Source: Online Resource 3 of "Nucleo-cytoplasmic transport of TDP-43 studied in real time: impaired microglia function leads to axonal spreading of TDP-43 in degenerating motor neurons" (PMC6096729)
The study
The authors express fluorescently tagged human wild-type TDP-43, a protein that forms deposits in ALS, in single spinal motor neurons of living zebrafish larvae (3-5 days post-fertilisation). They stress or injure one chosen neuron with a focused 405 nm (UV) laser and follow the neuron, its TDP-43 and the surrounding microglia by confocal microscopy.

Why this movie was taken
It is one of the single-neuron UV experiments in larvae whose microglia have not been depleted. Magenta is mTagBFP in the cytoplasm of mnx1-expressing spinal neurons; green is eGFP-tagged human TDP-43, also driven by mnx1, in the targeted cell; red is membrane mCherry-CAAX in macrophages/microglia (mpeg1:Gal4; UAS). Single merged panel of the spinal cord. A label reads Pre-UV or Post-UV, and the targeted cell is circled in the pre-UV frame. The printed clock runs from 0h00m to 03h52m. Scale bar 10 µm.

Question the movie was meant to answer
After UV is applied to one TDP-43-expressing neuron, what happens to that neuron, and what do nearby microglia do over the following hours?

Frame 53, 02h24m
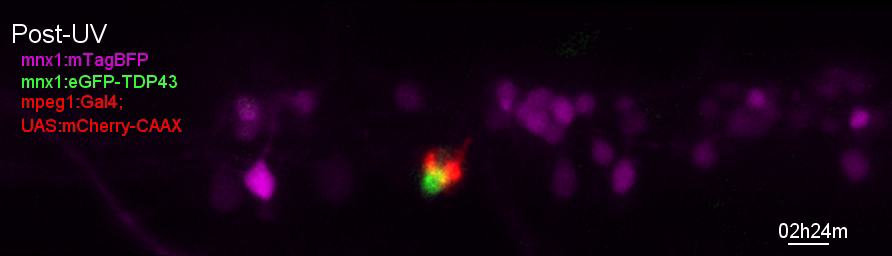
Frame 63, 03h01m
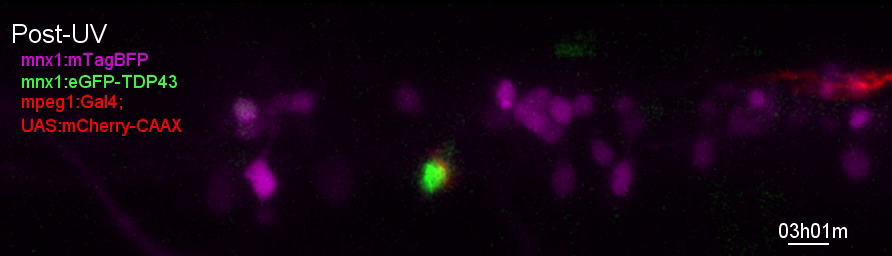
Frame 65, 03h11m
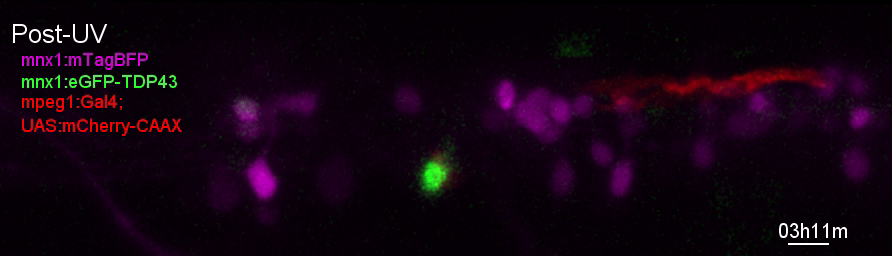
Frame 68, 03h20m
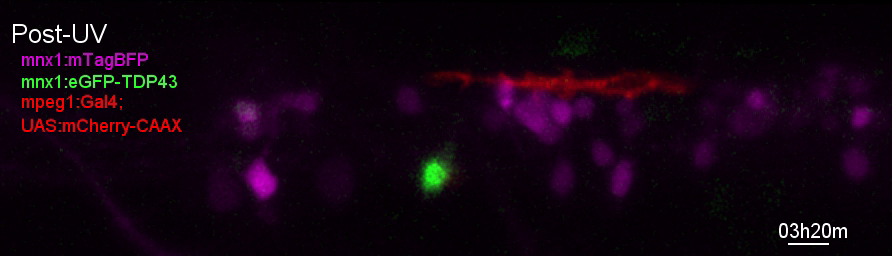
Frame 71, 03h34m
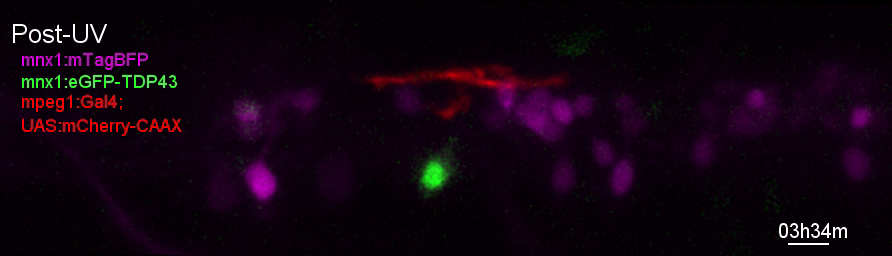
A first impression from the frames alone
The first microglion shrinks, rounds, becomes a closed shell and vanishes within about 20 minutes with no lateral exit. Frames: the cell is a smooth bright round body at 02h42m, a shell around a darker interior at 02h47m–02h51m, a dim patch at 02h56m and a trace at 03h01m. Dorsal somata stay visible and a second mpeg1 cell is bright, which argues against global bleaching or focus loss. Inference: departure in depth, or death or lysis of the phagocyte after prolonged contact. Rounding without re-branching differs from a simple return to surveillance.

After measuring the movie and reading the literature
Immune cell fades from stressed neuron's side
In one movie of a living fish, an immune cell that had pressed against a stressed motor neuron for more than two hours drew into a ball and faded from view over about 20-40 minutes without being seen to move sideways; leaving in depth is the likeliest cause, but the movie cannot rule out that it died.

What happened to this microglion cannot be decided from the movie: it is one cell, with no z-planes and no death reporter.

It reaches the UV-stressed neuron at about 18 minutes and stays against it for more than two hours. The finding says it then shrinks, rounds, becomes a closed shell and vanishes without moving sideways, perhaps by dying.

The disappearance is real. The red cell covers about 160 µm² at 00h46 and about 79 µm² at 02h42, when it is compact and smooth-edged. Its signal then falls to 18% by 03h01 and 2% by 03h20. Nothing red appears around it until a second cell, already visible at the far right from 02h42, comes past. Neuronal somata stay nearly steady, so general bleaching or defocus does not explain it.

The death reading is weakened by three results. A larger closed ring sits in the intact cell from about 00h23, so the shell is not a sign of dying; it fits the authors' remark that the cell appears to phagocytose a neighbour. Two earlier dips in red, one of 66%, both recovered, so losing projected red is not losing the cell. The final fade is graded, the remnant changes shape, and 0 of 8 frames show a separate fragment.

Other results cut the other way. The final loss never recovers on film. Edges broaden from 0.79 to 2.26 µm during the fade, more than dimming alone produces, but the intact cell had edges up to 4.9 µm earlier, so this does not identify defocus. Frame 59 also carries a step in green gain and soma brightness, although red falls long after it. I infer exit in depth at about 60% and death at about 25%.

Death has a precedent: vacuole-bearing microglia in zebrafish brain contract, round and burst by necroptosis (PMC11524473), suddenly and with debris. Departure has a closer one: the same laboratory reported microglia at UV-ablated spinal neurons shrinking to a sphere and leaving after about 251 minutes, though after re-branching (PMC4553390).

The source paper says the microglion 'finally migrates away' and calls the contact transient. The passages read do not describe the rounding or fading, and no figure shows this movie. In Online Resource 2, the only other movie opened, the microglion persists to the end: no repeat.

What remains is one rounded, fading cell beside a neuron that survived. The likeliest cause is ordinary departure.

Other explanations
1. Death or lysis of the phagocyte, about 25%. FOR: contracting, rounding and vanishing is how zebrafish brain microglia die by necroptosis in PMC11524473, and all 10 dying cells there held vacuoles; this cell has a vacuole-like ring, and it never returns on film. AGAINST: there rounding is followed by a burst and sudden loss of cytosolic label, with debris; here a membrane label fades over 19-38 min and 0 of 8 frames show a separate fragment, though membrane and cytosolic labels need not behave alike. The second cell comes no nearer than 9.8 µm to the green target in projection.
2. Acquisition change or focus drift, about 8%. FOR: step at frame 59, and no independent red reference other than the second cell. AGAINST: a similar step at frame 46 raised red; after frame 59 somata are nearly steady while red falls, and the second cell is bright.
3. Other, about 7%, including uptake by an unlabelled phagocyte, bleaching or quenching. AGAINST bleaching: red stayed high for two hours, then fell in minutes; the rim itself dims.

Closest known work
Nearest for the favoured reading: PMC4553390 (opened). Same lab, same UV method, zebrafish spinal cord. Same: microglia come to the target, shrink (229 to 129 µm²), stay spherical for 86 min on average, and leave after 251 min on average (n = 4). Different: neurons die; cells re-branch before migrating away.
Nearest for the death reading: PMC11524473 (opened). Zebrafish brain microglia with vacuoles stop, retract, round up and burst. Same: contraction, rounding, disappearance. Different: brain, cytosolic label, developmental debris, inhibitors and fate mapping, sudden loss with debris; no UV.
PMC11527359 (opened): primer on that work.
PMC6402705 (not opened; abstract): microglia leave the spinal cord after root avulsion; different injury.
PMC6096729: source paper, opened.
Left as new: only that one microglion, beside a neuron that survived, rounded and faded without re-branching; cause unknown.

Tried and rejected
Edge broadening as proof of defocus: rejected as specific evidence, since intact-cell frames reach 4.9 µm. Plain dimming of an unchanged cell: does not reproduce the widths. Global focus loss or bleaching: somata nearly steady 02h47-03h20 and second cell bright. Second cell being the first relocated: both seen together. Lateral exit: none, with a measure that does detect the second cell entering the same ring (maximum 68 at frame 66). Shell as a new death sign: an earlier closed ring is in the intact cell. Debris: none in 8 frames, but fragments overlapping the target would be missed. Whole-box sharpness score: dropped, contaminated by green bleed. Threshold count in Online Resource 2 picked up noise; only its images were used. At 03h52 a few red pixels (8 px, maximum 46) appear at the target; too weak to interpret.

